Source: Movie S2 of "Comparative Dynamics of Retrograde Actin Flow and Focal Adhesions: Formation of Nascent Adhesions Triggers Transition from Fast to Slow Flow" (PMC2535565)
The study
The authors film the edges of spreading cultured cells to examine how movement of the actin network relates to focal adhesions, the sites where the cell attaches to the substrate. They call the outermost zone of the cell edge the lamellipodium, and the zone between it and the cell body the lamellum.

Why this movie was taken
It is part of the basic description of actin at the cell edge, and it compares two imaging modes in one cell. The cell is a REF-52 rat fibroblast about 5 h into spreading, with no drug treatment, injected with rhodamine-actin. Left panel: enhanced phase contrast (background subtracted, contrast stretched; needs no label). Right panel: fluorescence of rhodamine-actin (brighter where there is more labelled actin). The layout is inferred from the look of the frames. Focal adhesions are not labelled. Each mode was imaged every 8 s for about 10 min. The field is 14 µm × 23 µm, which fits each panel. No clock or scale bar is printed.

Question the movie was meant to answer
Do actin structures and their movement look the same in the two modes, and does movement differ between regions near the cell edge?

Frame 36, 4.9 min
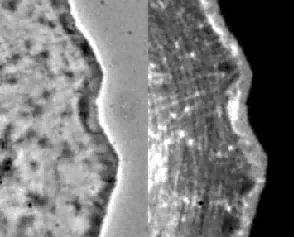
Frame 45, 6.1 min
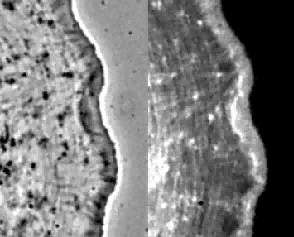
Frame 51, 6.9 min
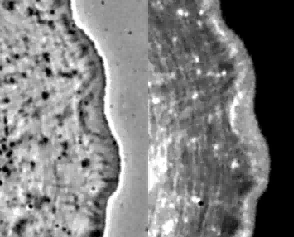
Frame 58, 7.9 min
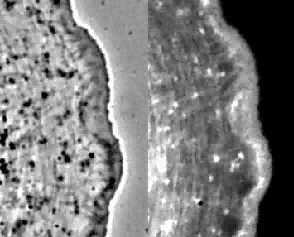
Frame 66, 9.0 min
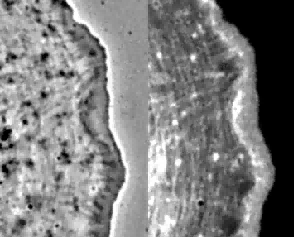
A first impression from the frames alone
Neighbouring edge segments alternate in repeated stall, condense and transport cycles of roughly 2.5 min. Seen: upstream of the old notch, dense actin bands form behind a stalled or withdrawing margin at about 4.2, 6.8 and 8.5-9 min. In the bulge they form at about 5.1-5.4 and 7.8-8 min. Each segment repeats after very roughly 2.5 min, and the bulge condenses about midway between upstream events. Known: periodic edge contractions occur in other spreading cells, often with shorter periods. Inference: an excitable actin or adhesion cycle may be coupled along the membrane, for example by tension or a laterally travelling activation. With only two or three cycles, chance alternation is possible.

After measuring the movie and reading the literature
Cell edge stalls locally, without a proven clock
In one spreading cell, stretches of the edge repeatedly stop, gather a dense actin band and advance again, but neither a 2.5-minute rhythm nor turn-taking between stretches could be shown.

The part that holds, in this one cell, is a local sequence: the edge stops or slips back, and a dense actin band appears behind it. Nine of ten clear stalls are followed by a band peak within 0.7 min, where chance gives about two. The converse is weaker: 13 of 22 band peaks have no clear stall before them, and with small stalls included only 10-12 of 18 are followed. Edge velocity agrees between phase contrast and labelled actin (r=0.87), the lamellum drifts by about a pixel and focus flicker is largely confined to phase. The first reader's event times are right.

The rhythm is not shown. Eleven intervals have median 2.46 min and CV 0.30. A rhythmless edge with the same speed and memory gives the same median and CV 0.43 (p=0.11). Only four of eight segments stall three or more times. Two other REF-52 cells give about 1.3 min by rougher tracing.

The turn-taking is not shown either. Bulge stalls sit at 0.30, 0.36 and 0.58 of the upper upstream cycle, which independent oscillators match in 12-22% of trials, but at 0.13 and 0.70 relative to the nearer upstream half. The two regions are not adjacent, and the segment between follows the bulge at a changing delay. Some results go the other way. Edge velocities 10-12 um apart are negatively correlated over the whole record in both channels, more than in any of 66 time shifts; S9 shows this at 8 and 14 um but not at 10 or 12, and some lagged correlations exceed surrogate limits. In the window claimed, after detrending, the effect is not significant. I tried several distances and lags, the record is short, and weak alternation could be missed. Coupling is therefore unproven, not excluded.

Cause is untested. Accumulation of actin while flow continues behind a stopped edge is the plain inference. Published flow (0.8 um/min) across the lamellipodium would take 2-2.5 min, but my flow fits did not reproduce it. Adhesions are unlabelled, and there is no tension or myosin perturbation of this cell.

Fig. 1B already shows a single-line kymograph of this cell with withdrawal and regrowth. Figs 2C and 5 and the Discussion describe the cycle and relate it to periodic contractions. The nearest opened paper, PMC4167701, measured local protrusion-retraction cycles of about 66 s in spreading REF52 cells. Only segment-to-segment timing would be new.

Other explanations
(a) True oscillator near 2.5 min: about 12%. For: 8 of 11 intervals lie between 1.9 and 2.7 min; width over published flow matches. Against: p=0.11; rows 35-58 skip the 6.7 min event; 2 of 8 segments stall once; about 1.3 min in other REF-52 cells. (b) Antiphase coupling by tension or travelling activation: about 10%. For: negative correlation at 10-12 um over the whole record in both channels, at 8 and 14 um in S9, and extreme lagged correlations. Against: disappears in the claimed window after detrending; distances differ between movies; many distances and lags were tried; the intervening segment lags the bulge by 0.5-0.8 then 0.3 min, with no fixed phase. (c) Imaging artefact: under 2%; two modes agree and the lamellum is stable. Not exclusive with any of these: adhesion formation pacing the stalls, untestable here because adhesions are unlabelled.

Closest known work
Nearest: PMC4167701 (opened, passages): spreading REF52 cells, local lamellipodial protrusion 38+/-30 s and retraction 28+/-21 s, kymographs at several edge positions, blocked by the MLCK inhibitor ML-7. Same cell line and local cycling; cycles are faster, and the passages read make no antiphase claim. PMC2581916 (opened, passages): spreading fibroblasts, edge velocity maps, contractions of about 18 s that travel laterally, and different motility modes in neighbouring regions; much shorter period. PMC3914813 (opened, passages): excitable-actin model of repeated lamellipodium growth and collapse with actin bundles forming in retraction, fitted to 12-18 min cycles; cites lateral waves and V-state bulges. PMC2535565: source. PMC5219974 and PMC1367294 could not be opened. Left as new: only possible turn-taking between segments, which is not shown here.

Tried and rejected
Phase-randomised surrogates cannot test periodicity, so an AR(1) null was used. Band argmax tracking and gradient flow fits gave speeds below the published value and were not used. Autocorrelation peaks near 2.3-2.6 min rest on two or three cycles. A single edge wave: no consistent slope of stall times across rows 5-178 after 3.8 min; only the early notch ruffle (0.4-3.3 min) travels. My first draft said S9 lacks negative long-range correlation; a check finds it at two of four distances, so that was withdrawn. No AR(1) null was run for S9. Eight literature searches found no antiphase report but also missed known titles.

